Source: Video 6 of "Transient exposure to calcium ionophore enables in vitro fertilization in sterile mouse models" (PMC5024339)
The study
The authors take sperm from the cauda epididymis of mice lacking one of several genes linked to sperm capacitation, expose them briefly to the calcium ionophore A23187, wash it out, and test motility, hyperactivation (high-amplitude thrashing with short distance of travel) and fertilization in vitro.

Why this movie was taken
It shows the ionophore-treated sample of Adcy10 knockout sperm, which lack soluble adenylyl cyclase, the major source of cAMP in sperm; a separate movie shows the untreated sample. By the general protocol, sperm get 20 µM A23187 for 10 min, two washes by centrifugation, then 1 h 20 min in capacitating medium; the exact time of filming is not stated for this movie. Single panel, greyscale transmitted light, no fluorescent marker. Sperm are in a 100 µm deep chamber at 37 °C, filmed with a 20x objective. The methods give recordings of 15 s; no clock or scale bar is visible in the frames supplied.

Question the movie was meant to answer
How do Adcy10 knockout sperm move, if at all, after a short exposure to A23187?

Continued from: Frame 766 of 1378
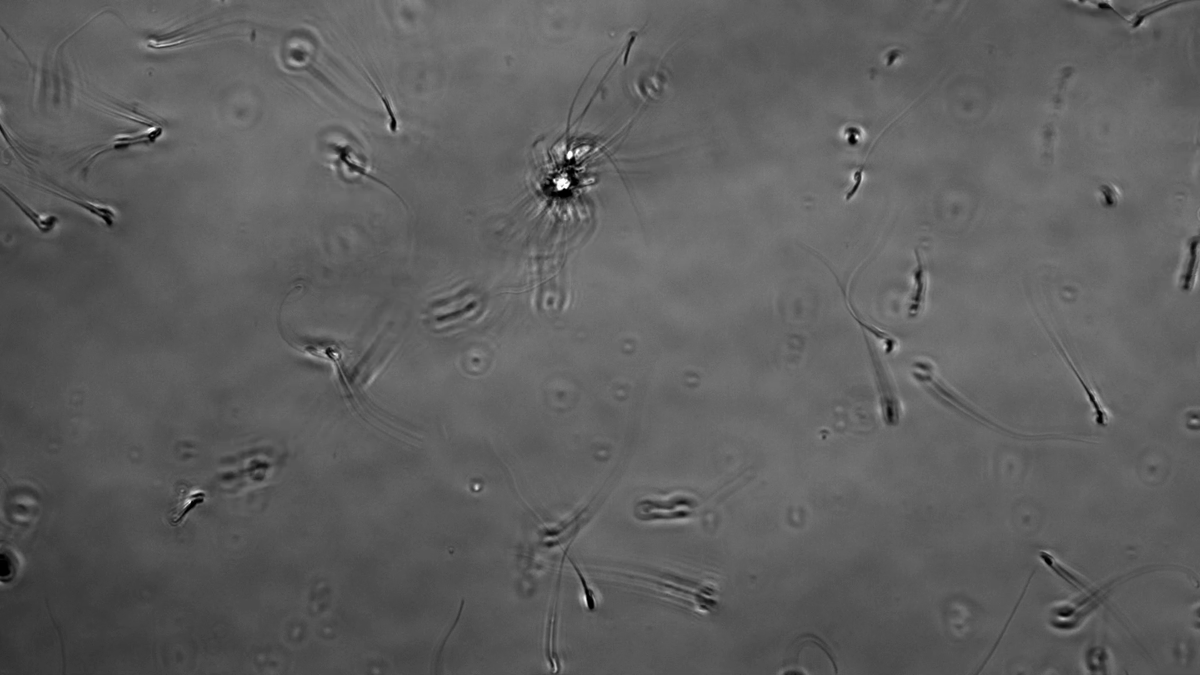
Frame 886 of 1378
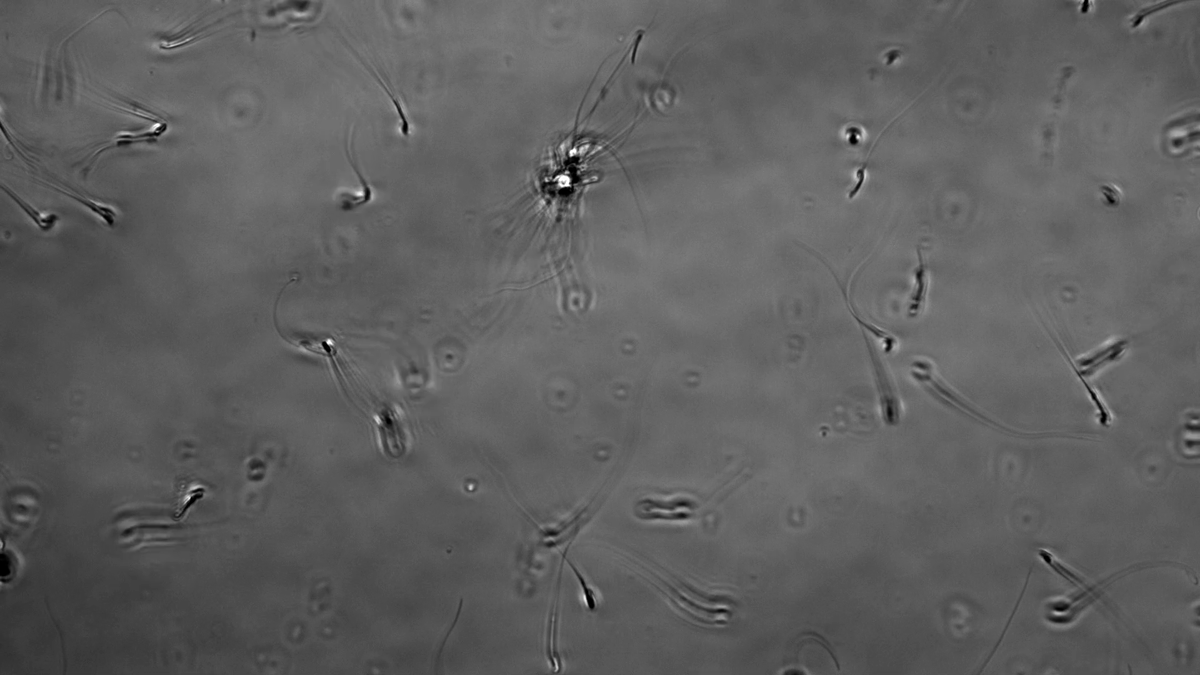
The most strongly bending *Adcy10*-null sperm keeps its hyperactivation-like pattern after the overlapping swimmer has moved away toward the upper edge. Its tail swings from down and right to pointing up, reversing the cell's orientation. Its head and midpiece straighten and hook again within about a tenth of a second, over and over, while the cell drifts only about a quarter of a sperm length. Repeated recovery from such deep bends requires dynein activity to keep alternating across the axoneme. Residual calcium probably exaggerates the bends, although rolling may deepen their apparent curvature.

Progressive motility also persists. A sperm entering from the right covers about three-quarters of a length while yawing. The swimmer that slipped past the clump travels about two-thirds, then nearly stalls below a stationary sperm with a curled tail, lower left of the clump, perhaps through changed beating, contact or swimming in depth. The slow-beating cell left of the clump finally creeps out through the upper edge, so it was a weak swimmer and not a tethered one.

A lower-centre sperm bends and partly straightens repeatedly as it inches forward about an eighth of a length, another weakly powered cell. Many others remain still.

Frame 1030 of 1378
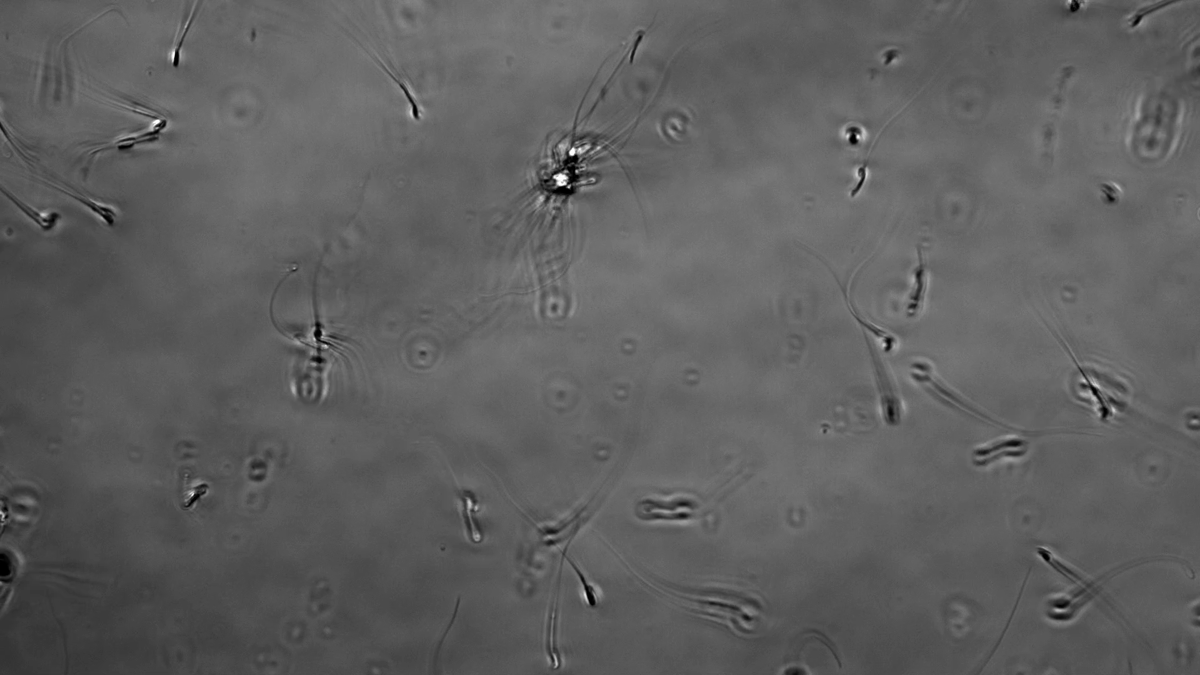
The strongest-bending *Adcy10*-null sperm is now turning hyperactivation-like bends into travel. Its head and midpiece still fold sideways and re-extend, but it advances about three-quarters of a sperm length to overlap the stationary curl-tailed sperm, with its own tail straighter. Deep bending and progression are therefore not fixed, separate states in this cell; calcium acting on the axoneme may be fluctuating, or rolling may change how the bends add up.

The swimmer that had stalled below the curl-tailed sperm frees itself and covers roughly three-fifths of a length, so the pause was not motor failure. In other work, mouse sperm attach briefly and then leave on a new heading in the same way (PMC4354980). A blurred sperm, probably the one that earlier beat head-on in one place, meanwhile swings beside the curl-tailed cell, though the crossing makes the tails hard to assign.

Other swimmers cover about two-thirds of a length, one to the left edge and one leftward on the right. If the recording lasts 15 s, that is roughly 50 µm/s, below the earlier estimates but still sustained ATP-driven swimming. Many others stay still.

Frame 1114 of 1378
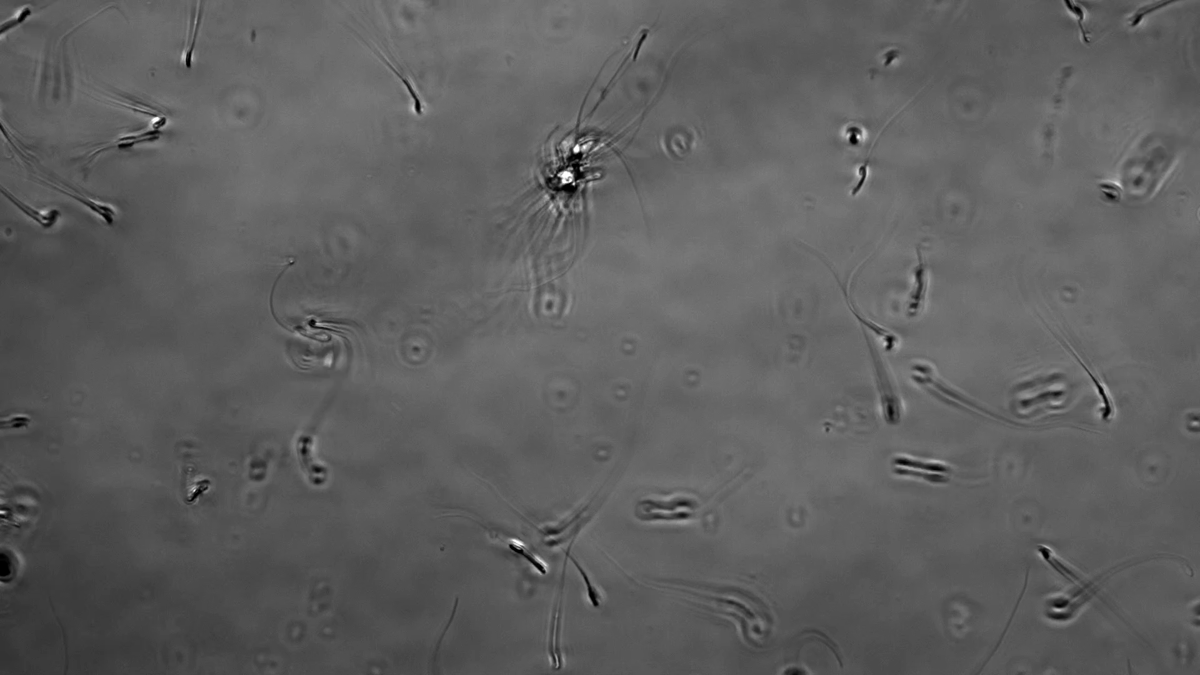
The strongest-bending *Adcy10*-null sperm swims clear of the stationary curl-tailed cell, drawing its tail across it. It moves about half a sperm length downward, bending its head and midpiece side to side with its tail trailing back, so it was passing rather than captured. In the oviduct, deep bends help sperm detach from the lining, but these two cells may simply lie at different depths.

Near the upper right, a defocused sperm that came in from the right edge swings repeatedly between upright and oblique while advancing only about a fifth to a quarter of a length, so much of its bending goes into yaw.

Two leftward swimmers on the right each cover roughly a third of a length, showing that dynein-driven waves persist. The lower-centre sperm bends sharply near its head and relaxes again about every 0.4 s, if the recording lasts 15 s. That is active beating at only two to three cycles a second, as might be expected where cAMP is not raising beat frequency, and it gives little thrust. Many others remain still, so the recovery remains uneven.

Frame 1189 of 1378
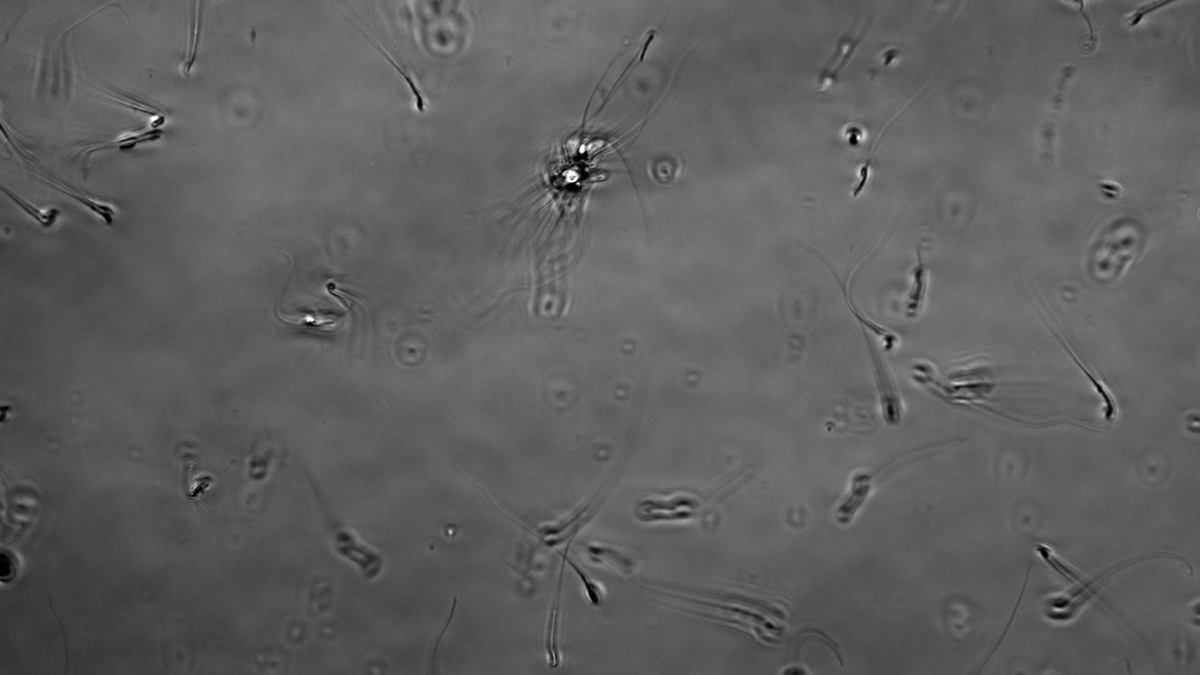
Wide yaw and forward progress still go together in the motile *Adcy10*-null sperm. The swimmer below the curl-tailed sperm covers about half a sperm length, and two leftward swimmers on the right each cover about a third while tilting repeatedly. The defocused upper-right cell now advances nearly half a length as it swings, so it is progressive despite its wide yaw. Others enter from the upper edge, and a lower-centre swimmer passes through the crossed, stationary sperm without being held.

The nearby slow cell keeps hooking near its head and straightening, so the bend comes and goes within the interval instead of relaxing once. Dynein forces therefore rise and fall actively but slowly, as might happen when calcium permits bending but cAMP is not raising beat frequency. Beside the curl-tailed sperm, the formerly head-on cell still beats without getting away, and the overlap obscures both waveforms.

Many others remain still, and none visibly starts swimming.

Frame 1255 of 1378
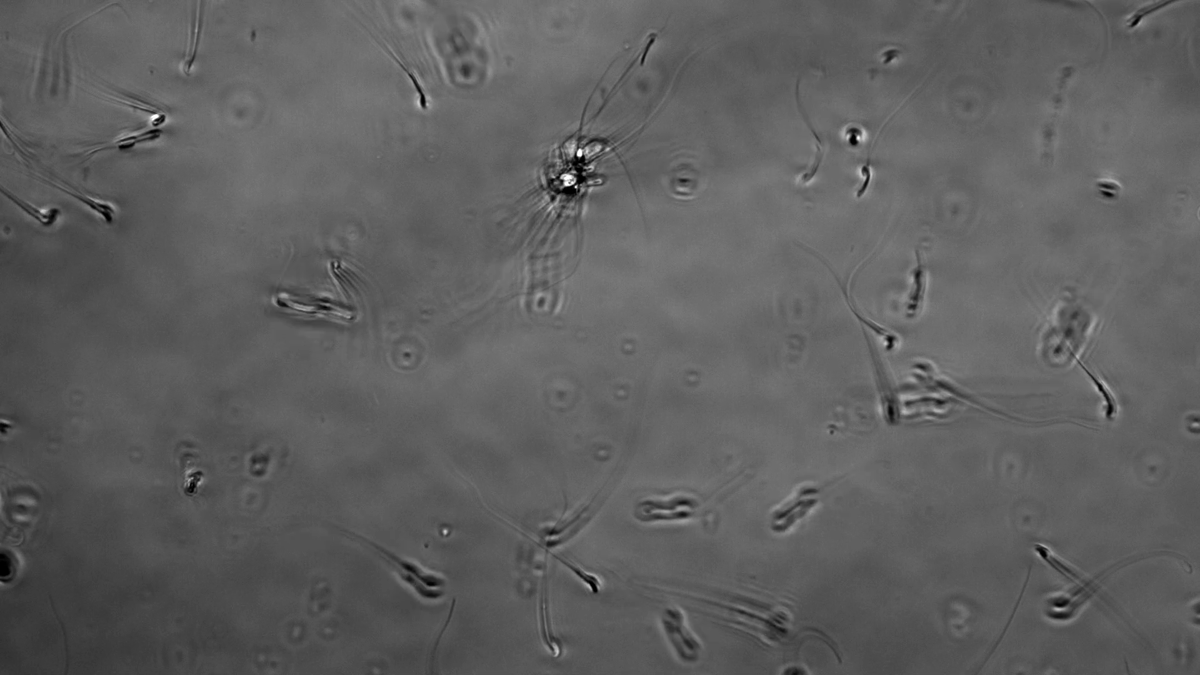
The swimmer below the curl-tailed sperm now gives the best view of its bends, and they go both ways. It folds its head and midpiece first toward the lower field and then upward, then straightens onto nearly its original heading about two-fifths of a sperm length on. Alternating bends cancel as turns but still push forward, whereas one-sided bending would make the cell circle. This does not rule out a calcium-biased beat, because mouse sperm that roll once per beat show each bend on alternate sides and so swim straight on average (PMC4354980).

At the upper edge, a swimmer comes into focus with opposite curves along its flagellum after advancing about two-thirds of a length, consistent with a travelling wave. Other swimmers continue, including the lower-centre and defocused upper-right cells.

The slow lower-centre sperm bends weakly near its head and then quietens with its flagellum nearly straight, while a stationary neighbour bends slightly near its head. Weak dynein activity is probable, though the passing swimmer could have stirred them. Most others remain still.

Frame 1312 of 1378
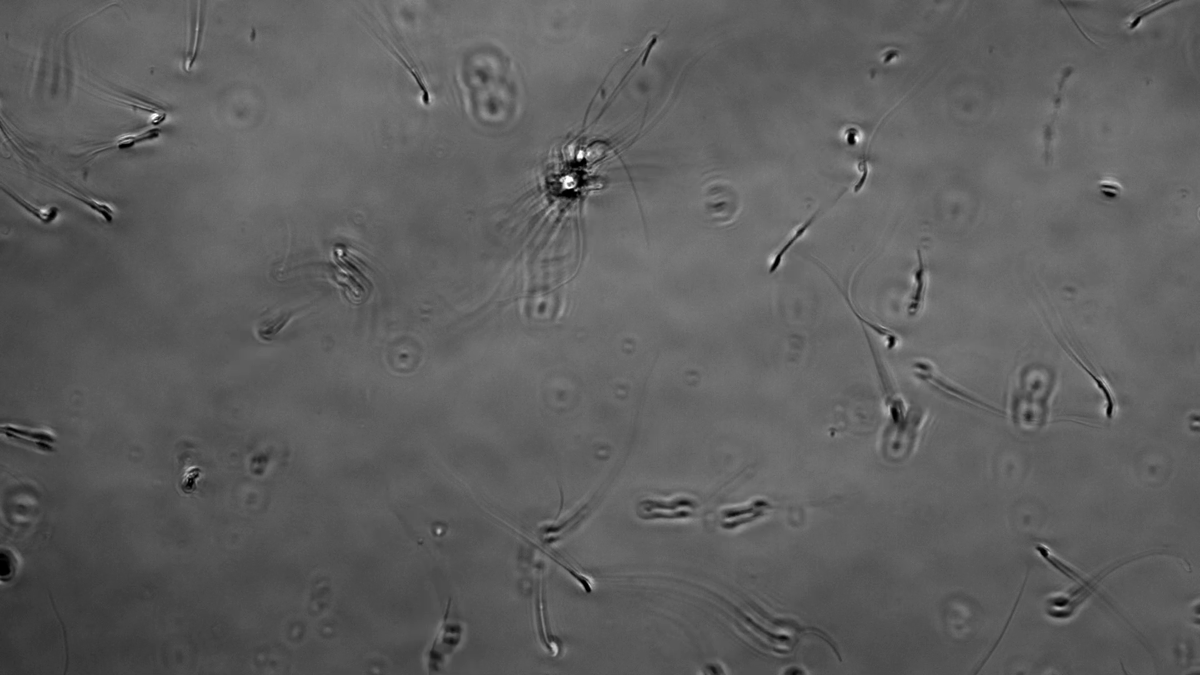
The *Adcy10*-null swimmers remain powered, but their net course depends on how evenly the bends cancel. The swimmer near the lower edge turns from oblique to nearly straight down and stays there, advancing about a third of a sperm length. The lasting turn suggests some asymmetry, perhaps calcium-driven, though a change in rolling or the chamber surface could also turn it.

The cell from the upper edge covers about half a length while its midpiece straightens, curves in opposite directions and straightens again, as a travelling wave would make it do. Another, overlapping a stationary head on the right, rotates nearly a right angle with little travel. Beside the curl-tailed sperm, a head swings widely without escaping, so active bending there still yields no progress.

The slow lower-centre sperm's nearly straight flagellum gradually arches while its head stays put. A swimmer leaving nearby could have stirred it, but this cell has crept about one sperm length since the recording began, roughly 8 µm/s, so its own weak, slow bending is the likelier cause. Many neighbours stay still.

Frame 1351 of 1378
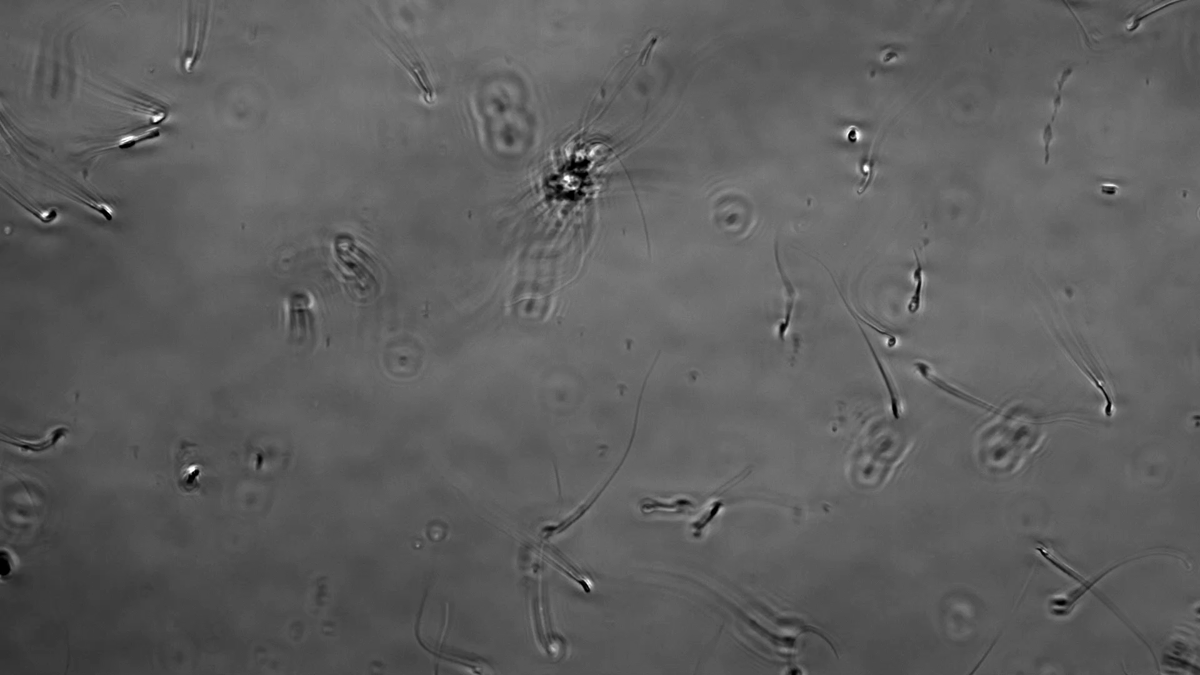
Propulsion in the *Adcy10*-null sperm persists to nearly the end of the recording, and strong bending still gives different amounts of travel. The upper-edge cell tilts between oblique and near-vertical while advancing about a third of a sperm length. The one rotating over a stationary head on the right now moves clear of it. That cell and two other strongly defocused sperm keep flipping orientation as they drift, so swimming at other depths continues.

Beside the curl-tailed sperm, a head swings in a wide arc and tips end-on, so the beat is probably three-dimensional. As the downward swimmer's front end reaches the lower edge, its flagellum sweeps through nearly a right angle.

Calcium probably acts on the axoneme downstream of missing cAMP. Untreated *Adcy10*-null sperm in the companion film only twitch in place, so ionophore is the likely cause of this swimming, within the limit of one field each. Many in-focus sperm still hold still, so the apparent rescue is partial; a small focus shift explains several tails sharpening.

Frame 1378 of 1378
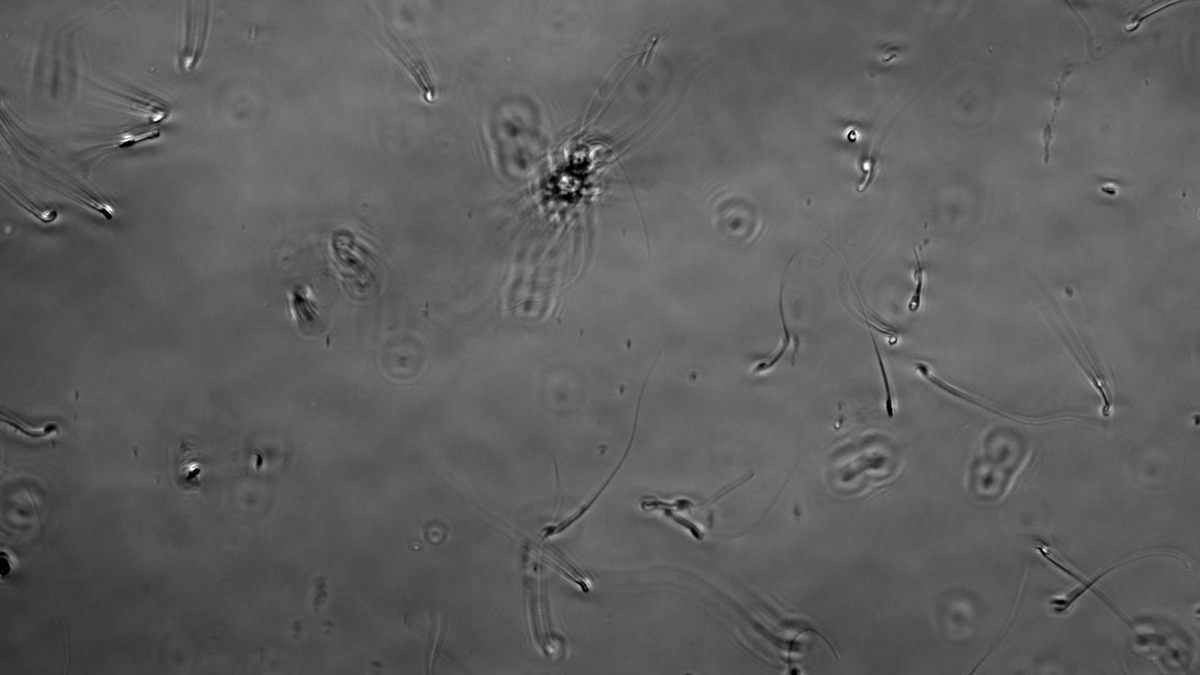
The *Adcy10*-null swimmers are still beating when the recording ends, so their dynein remains ATP-powered without soluble adenylyl cyclase. The upper-edge cell swings from near-vertical to oblique and back, then hooks its front end sharply, advancing only about a fifth of a sperm length in roughly 0.3 s if the recording lasts 15 s. Lower in the field, another swings through large angles beside a stationary sperm with little travel.

The head beside the curl-tailed sperm turns end-on, lengthens again and tilts without leaving, tipping through depth as it beats. Defocused cells near the clump and on the right keep reorienting as they drift.

Altogether, progressive swimming, slow creeping and hyperactivation-like bending coexist with many still cells, whereas untreated knockouts in the companion film stay in place. Residual calcium, or a lasting change it triggered, may support the axoneme downstream of missing cAMP, but this movie measures neither, and motility alone does not establish fertilizing ability.

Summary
Mouse sperm swim when ATP-powered dynein slides axonemal microtubules, sending bends along the flagellum. Soluble adenylyl cyclase normally supplies the cAMP that activates PKA and raises beat frequency; calcium then promotes hyperactivated bending. These *Adcy10*-null cells lack the first step, and without help they only vibrate in place (PMC10160483, PMC11855772).

By frame 130 (about 1.4 s if the recording lasts 15 s), several swim in different directions past stationary neighbours, so flow does not carry them. From about 2.4 to 8 s (frames 220–766), swimmers combine wide yaw with net travel; one completes a left-right cycle in about a third of a second. Slower cells creep, and one that beat head-on in a fixed place for about 6.5 s swims away (frames 610–766). One swimmer then folds deeply with little progress (frames 712–886, about 8–10 s) before travelling again by frame 1030 (about 11 s). Beating persists to the end. Many other cells stay nearly still. Residual calcium or a lasting downstream change probably supports the axoneme, but the movie measures neither.

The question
Answered for motility: after A23187, at least ten *Adcy10*-null sperm travel half a sperm length or more with wide yaw, at very roughly 50–100 µm/s given the assumed duration and length (frames 1–130 and 277–652). Others creep at about 8–30 µm/s. Hyperactivation-like bending with little travel is clearest in frames 712–886, but that cell progresses again by frame 1030, so the states are mixed. Many cells remain nearly still in frames 1, 766 and 1378.

In the companion untreated film, about 70 features followed for the same number of frames all stayed within about a sixth of a sperm length, twitching a few times a second. Ionophore therefore probably caused the swimming, although this is one field each. Rolling and defocus prevent firm measurement of asymmetry or the hyperactivated fraction. Fertilizing ability is not tested here.

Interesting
First, the response is graded rather than all or none: fast swimmers, creepers and still cells share one field. Cells that looked tethered crept out of view, and one held cell released itself, so attachment explains part of the apparent stillness. Calcium clearance, ATP or viability may explain the rest. The heterogeneity is clear but its cause is not; calcium imaging with a viability dye, tracked from washout, could test this.

Second, the same cell alternates between deep, nearly stationary bending and progression (frames 712–1030). Calcium may fluctuate within one cell, or rolling may change how its bends add up, since rolling once per beat lets an asymmetric beat carry mouse sperm straight (PMC4354980). I am fairly confident of the switch. High-speed three-dimensional tracking with a calcium indicator would separate these causes.

Third, the creeping cells beat slowly: one left of the clump bends about every third of a second (frames 355–620) and one in the lower centre about every 0.4 s (frames 1030–1190), smoothly enough that aliasing is unlikely. Untreated knockouts also twitch at a few cycles a second, so ionophore may add bend size and thrust more than beat rate. My confidence is moderate. Head-tethered cells filmed with and without ionophore and a permeable cAMP analogue would test it.

